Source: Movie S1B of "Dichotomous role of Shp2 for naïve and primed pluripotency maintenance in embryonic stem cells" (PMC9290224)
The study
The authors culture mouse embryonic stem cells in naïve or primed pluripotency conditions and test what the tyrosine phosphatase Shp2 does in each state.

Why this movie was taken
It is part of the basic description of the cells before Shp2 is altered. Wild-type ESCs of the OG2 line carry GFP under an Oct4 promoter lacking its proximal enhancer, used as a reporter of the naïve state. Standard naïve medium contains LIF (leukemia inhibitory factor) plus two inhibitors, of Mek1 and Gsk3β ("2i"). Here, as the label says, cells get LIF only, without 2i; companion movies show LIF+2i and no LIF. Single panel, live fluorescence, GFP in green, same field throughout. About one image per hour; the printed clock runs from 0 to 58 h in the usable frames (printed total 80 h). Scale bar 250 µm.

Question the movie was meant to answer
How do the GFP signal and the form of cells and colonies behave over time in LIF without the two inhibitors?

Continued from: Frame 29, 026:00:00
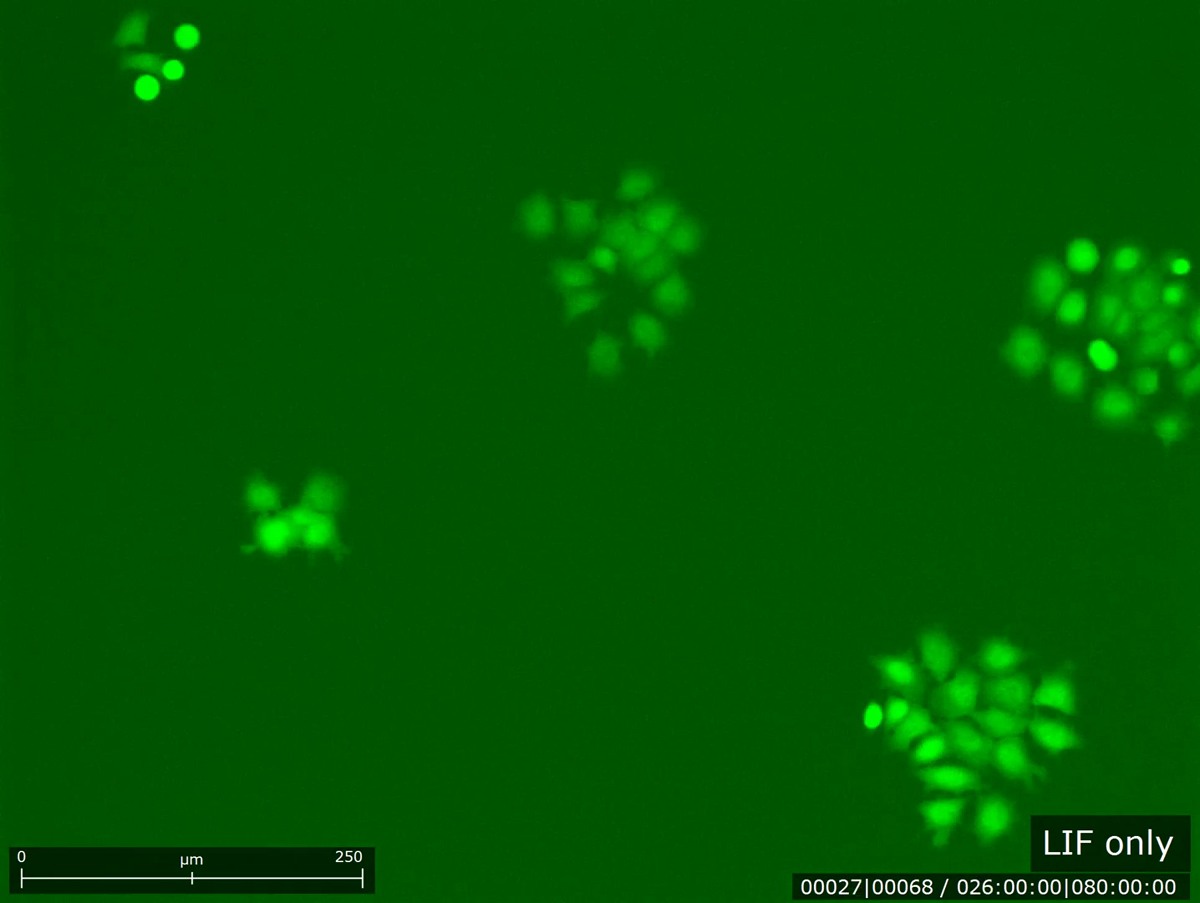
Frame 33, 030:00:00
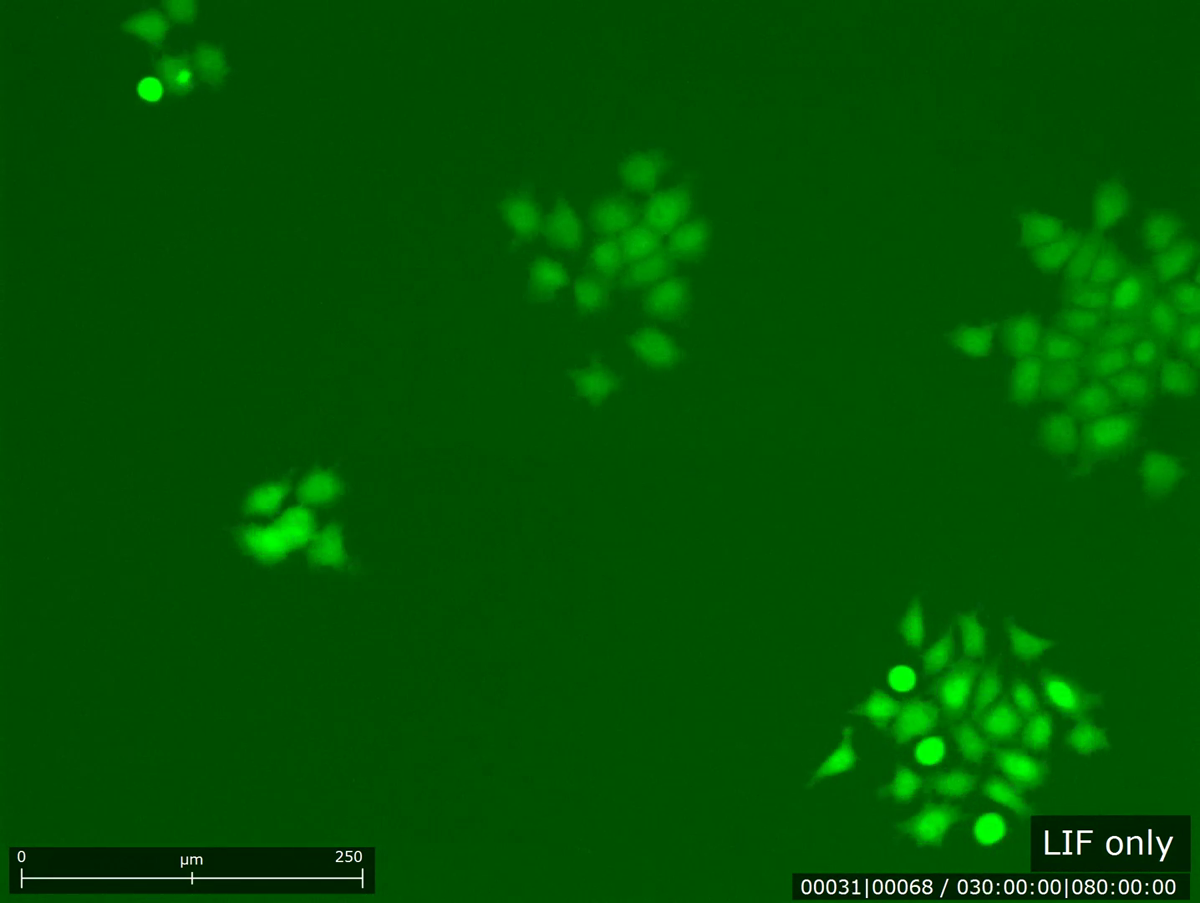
The ESCs finish this division wave at different times, and their daughters spread apart instead of compacting into domes. In the lower right colony, edge and interior cells round up in turn and many split within one to two hours. The count rises from about eighteen to twenty-three or twenty-four, and three cells are still round at 30 h. One daughter at its left edge elongates within an hour, extends a long process and then separates, probably through actin-based migration with weak cadherin contacts. The rightmost colony flattens back into a close sheet, but a late pair at its edge also respreads apart.

In the upper left group, the three balls meet different fates. The topmost is replaced by two cells by 27 h, so it divided. Another stays round for about five hours, and the third gives way at 29 h to a bright body about 10 µm across, lying on a flat cell. For these two, mitotic delay, detachment or death now seems likelier than the synchronous mitosis I proposed. The central and lower left colonies reshape without clear division.

GFP remains in every visible cell. The rightmost colony dims as its cells respread, so thinning could explain this without reporter shutdown.

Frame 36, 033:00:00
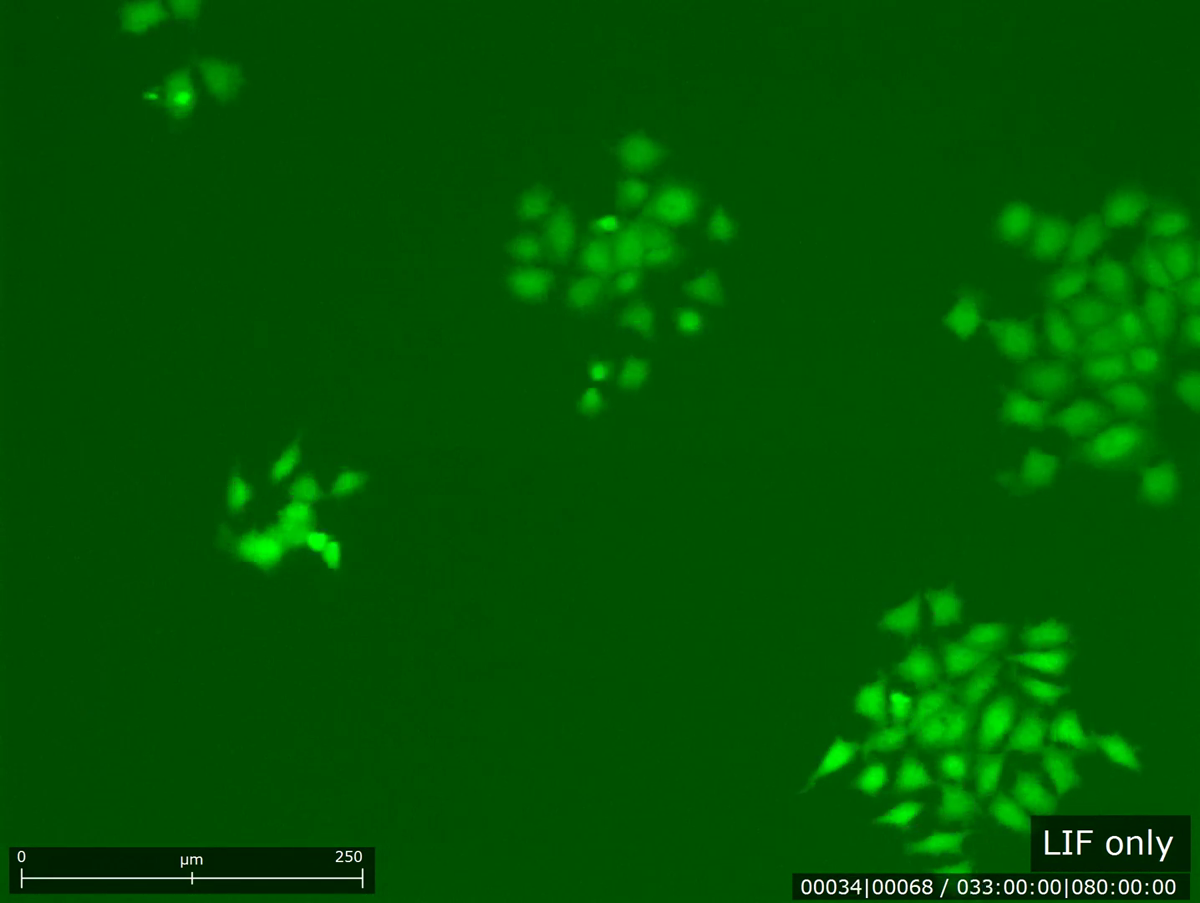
The ESCs in the central and lower left colonies now take their turn dividing, each as a cluster of near-simultaneous mitoses. By 32 h the lower edge of the central colony holds a chain of small bright bodies, mostly paired like daughters, and its count rises from about fourteen to twenty by 33 h. The two upper cells of the lower left group become four by 32 h, and a lower cell appears to split by 33 h. These rounds follow the previous ones by about 11–14 h, so LIF alone supports continued cycling.

The lower right colony reaches about thirty cells as most of its balls give way to flattened daughters. One ball instead becomes a small, irregular bright body, possibly a dying cell. The upper left group's persistent ball vanishes after 31 h, leaving only tiny fragments, which favours death or detachment over completed mitosis.

New daughters respread without doming. All visible intact cells keep GFP. Summed GFP keeps rising as cells multiply and spread, while typical brightness barely changes, so many daughters are probably making new GFP rather than only sharing what they inherited. A minority that had recently switched off would still be hidden.

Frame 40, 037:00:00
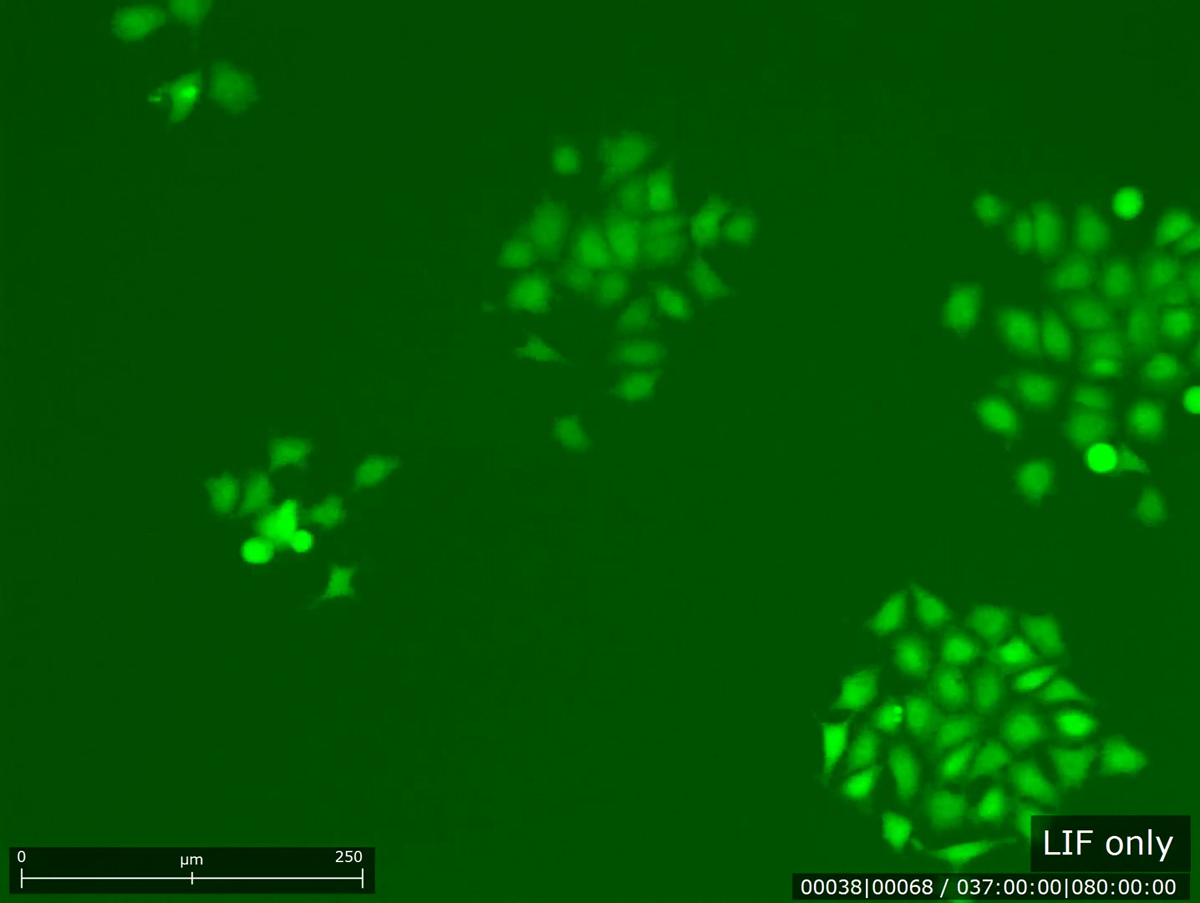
The rightmost colony enters a new division round about 10–11 h after its last, so its ESCs keep cycling quickly on LIF alone. A cell beyond its lower edge splits into two touching balls by 36 h, and by 37 h the daughters have respread roughly 40 µm apart. A large neighbour, rounding since 35 h, is still a ball, probably in mitosis, and two more round up at the margin.

In the central colony, a ball and a daughter-like pair at 35 h flatten within an hour. The lower left core rounds repeatedly, while one outer cell crawls away. The lower right colony mostly reshapes: a ball at 34 h is gone by 35 h, probably divided, and some edge cells align along a smoother but still flat margin. Its small bright body persists, possibly debris from a dying cell. The upper left group shows no division.

GFP persists everywhere. Rounded cells shine strongly even in the dimmer rightmost colony, again pointing to flattening, though stable GFP could mask recent shutdown.

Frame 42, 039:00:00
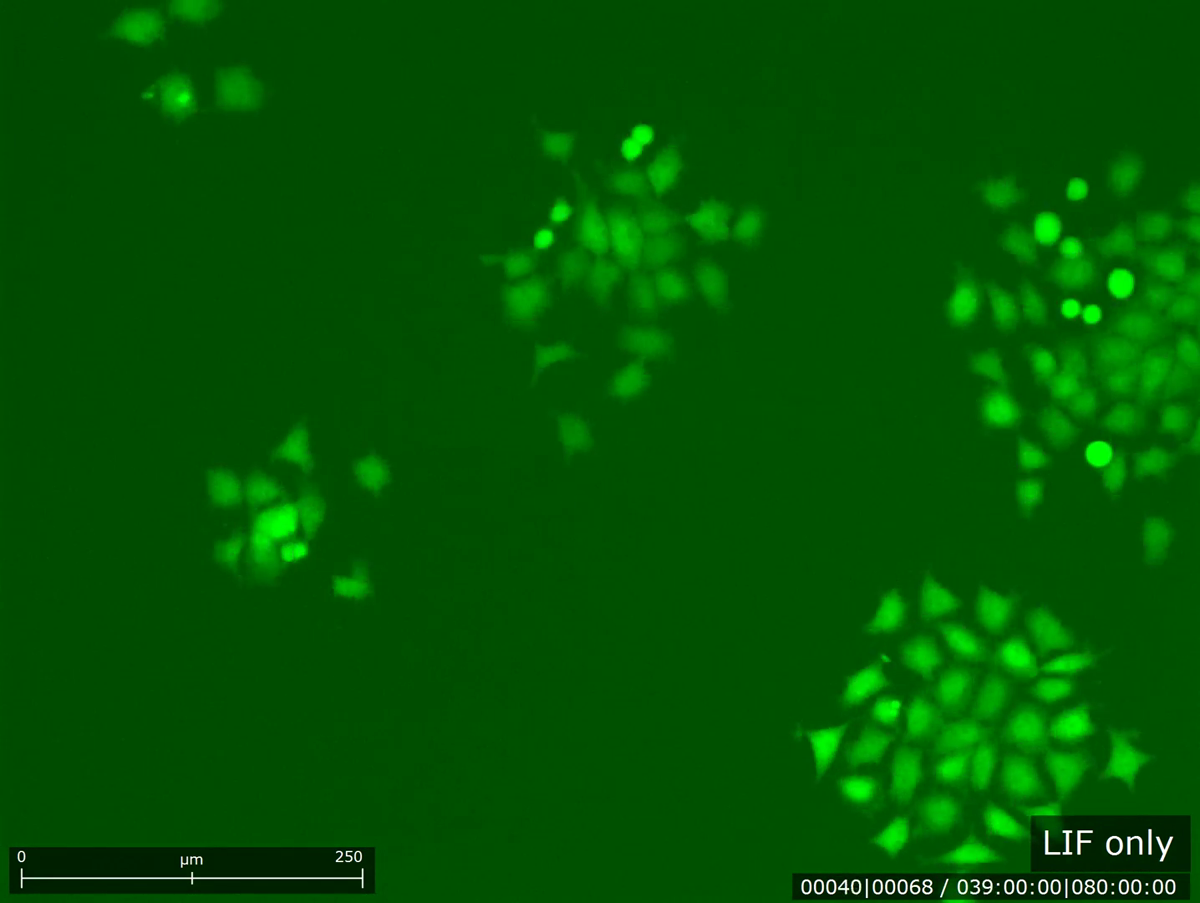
The rightmost colony's division round now spreads inward, while the central colony starts another patch of mitoses. In the rightmost colony, a flat upper cell gives way to two balls by 38 h. The solitary lower left cell rounds at 38 h and leaves two spread daughters by 39 h, when several other balls, including a close pair, occupy the interior. In the central colony, two flat cells are replaced by ball pairs between 38 and 39 h, so rounding and cleavage can fit within an hour. These come only 6–7 h after that colony's last cluster of divisions, probably from cells that had lagged.

The large ball I called probably mitotic began to round at 35 h and has been fully spherical since 37 h, without cleaving, making mitotic delay or detachment likelier. In the lower left group, one ball respreads, while the core stays bright, perhaps because cells overlap.

The lower right colony only reshapes. Its flat cells remain brighter than those of the rightmost colony, which could reflect thickness or inherited differences in reporter level; GFP persists in all visible cells.

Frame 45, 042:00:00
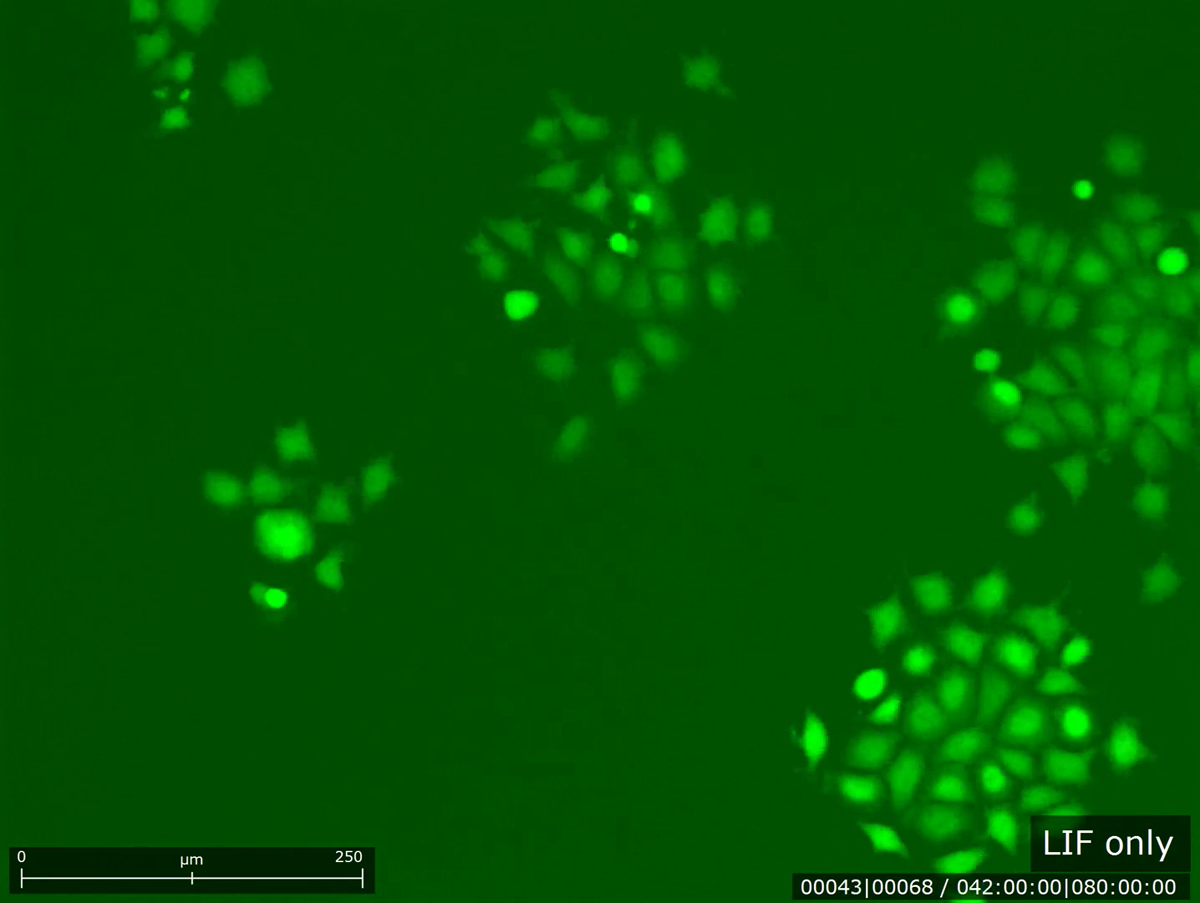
The upper left group shows that it is still cycling: two of its four cells divide almost together. One is a ball by 40 h, both are daughter pairs at 41 h, and by 42 h four smaller cells have respread. Followed back, these two are sisters from the division seen at 25 h, so both took about 16 h; in other work sister ESCs also keep closely matched cycles [PMC6541595]. The earlier death or detachment there therefore did not reflect a group-wide arrest.

The lower right colony starts a new round, roughly 9–12 h after its last. A pair of small bodies flattens within an hour, and an edge cell rounds up. In the central colony, the daughters flatten by 40 h, a further cell rounds at 41 h and gives way to small balls by 42 h, and a thin, spindle-shaped cell, possibly one of the earlier daughters, moves clear of the margin, suggesting motility with weak cohesion. The rightmost colony's long-lived ball disappears after 40 h without a clear daughter pair, so its fate is unresolved.

The lower left core draws into a smooth, bright mass about 40 µm wide while its outer cells stay flat, perhaps local compaction or piling up. Its brightness may reflect thickness; GFP persists in all visible cells.

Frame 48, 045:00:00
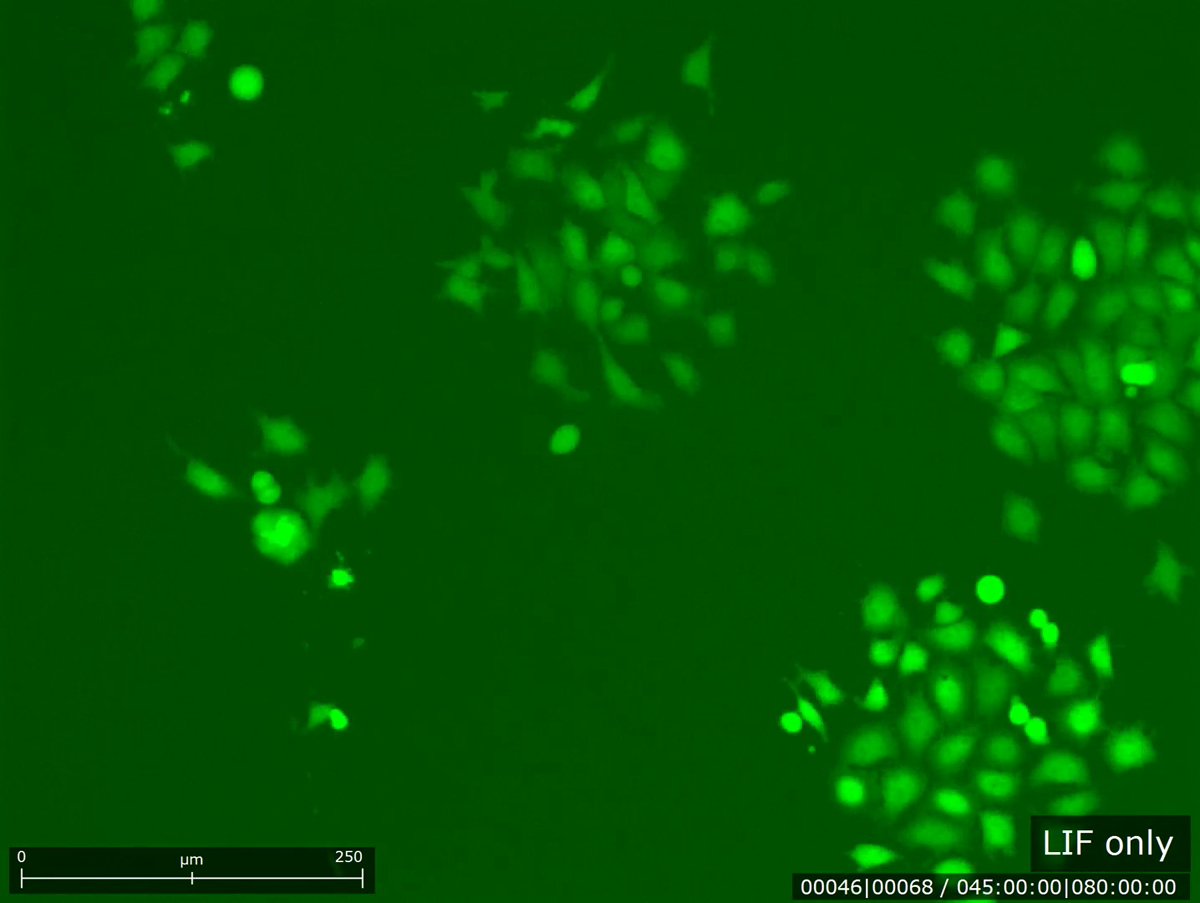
The lower right colony's division round peaks, about 12–15 h after its last. Its left edge ball becomes two spread cells by 43 h. The cell beyond it extends a process, rounds at 44 h and leaves a ball beside a spindle-shaped daughter by 45 h; two more ball pairs and a new ball then appear. The rightmost colony's edge pair flattens by 44 h, while an interior body elongates into two lobes, probably late mitosis.

Cohesion keeps weakening in the central colony: its upper edge cells become spindle-shaped and spread outward, probably by actin-driven migration, as a pair at the right respreads. In contrast, the lower left core stays compact and now looks lobed, supporting a small pile of cells.

One cell there, carrying a bright ball, travels nearly 100 µm in 3 h, with fragments appearing near its path. Fast crawling or drift of a loosely attached, damaged cell could explain this. A neighbour shrinks and turns ragged, possibly dying.

GFP persists in all visible intact cells, including the migrating ones, so motility alone does not mark reporter loss.

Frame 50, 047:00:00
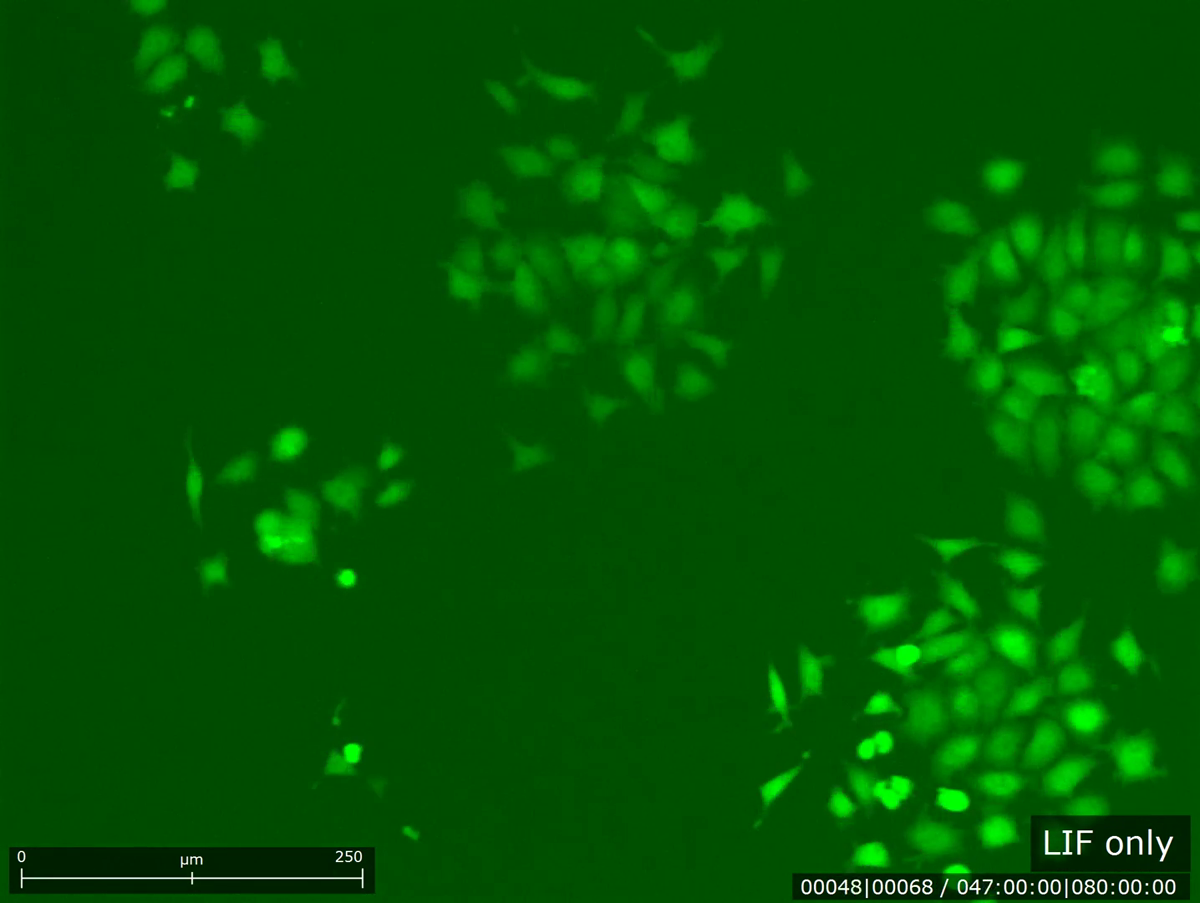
The ESCs complete much of this division round, and many daughters separate rather than join their colony. The upper left group's ball gives rise to two cells by 46 h, about 50 µm apart at 47 h, making seven. Followed back, it is a daughter of the later, 27 h division, so its cycle of about 19 h is only slightly longer than that of the cells that divided at 41 h. In the lower left group, a spindle-shaped cell becomes a pair of balls within an hour, and its likely daughters are well apart by 47 h.

The lower right colony's top ball yields two pointed cells in the gap toward the rightmost colony, while new balls and pairs appear along its lower left edge. Fast cleavage followed by dispersal fits continued cycling with weak cadherin adhesion.

The lower left core loses its smooth outline, so its compaction is not progressing. Its ragged neighbour shrinks to a ball, and the travelling cell slows and thins amid fragments, favouring damage or death. The rightmost colony's ragged, bright body could be blebbing or respreading. Intact cells remain GFP-positive, so dispersal still precedes any visible reporter loss.

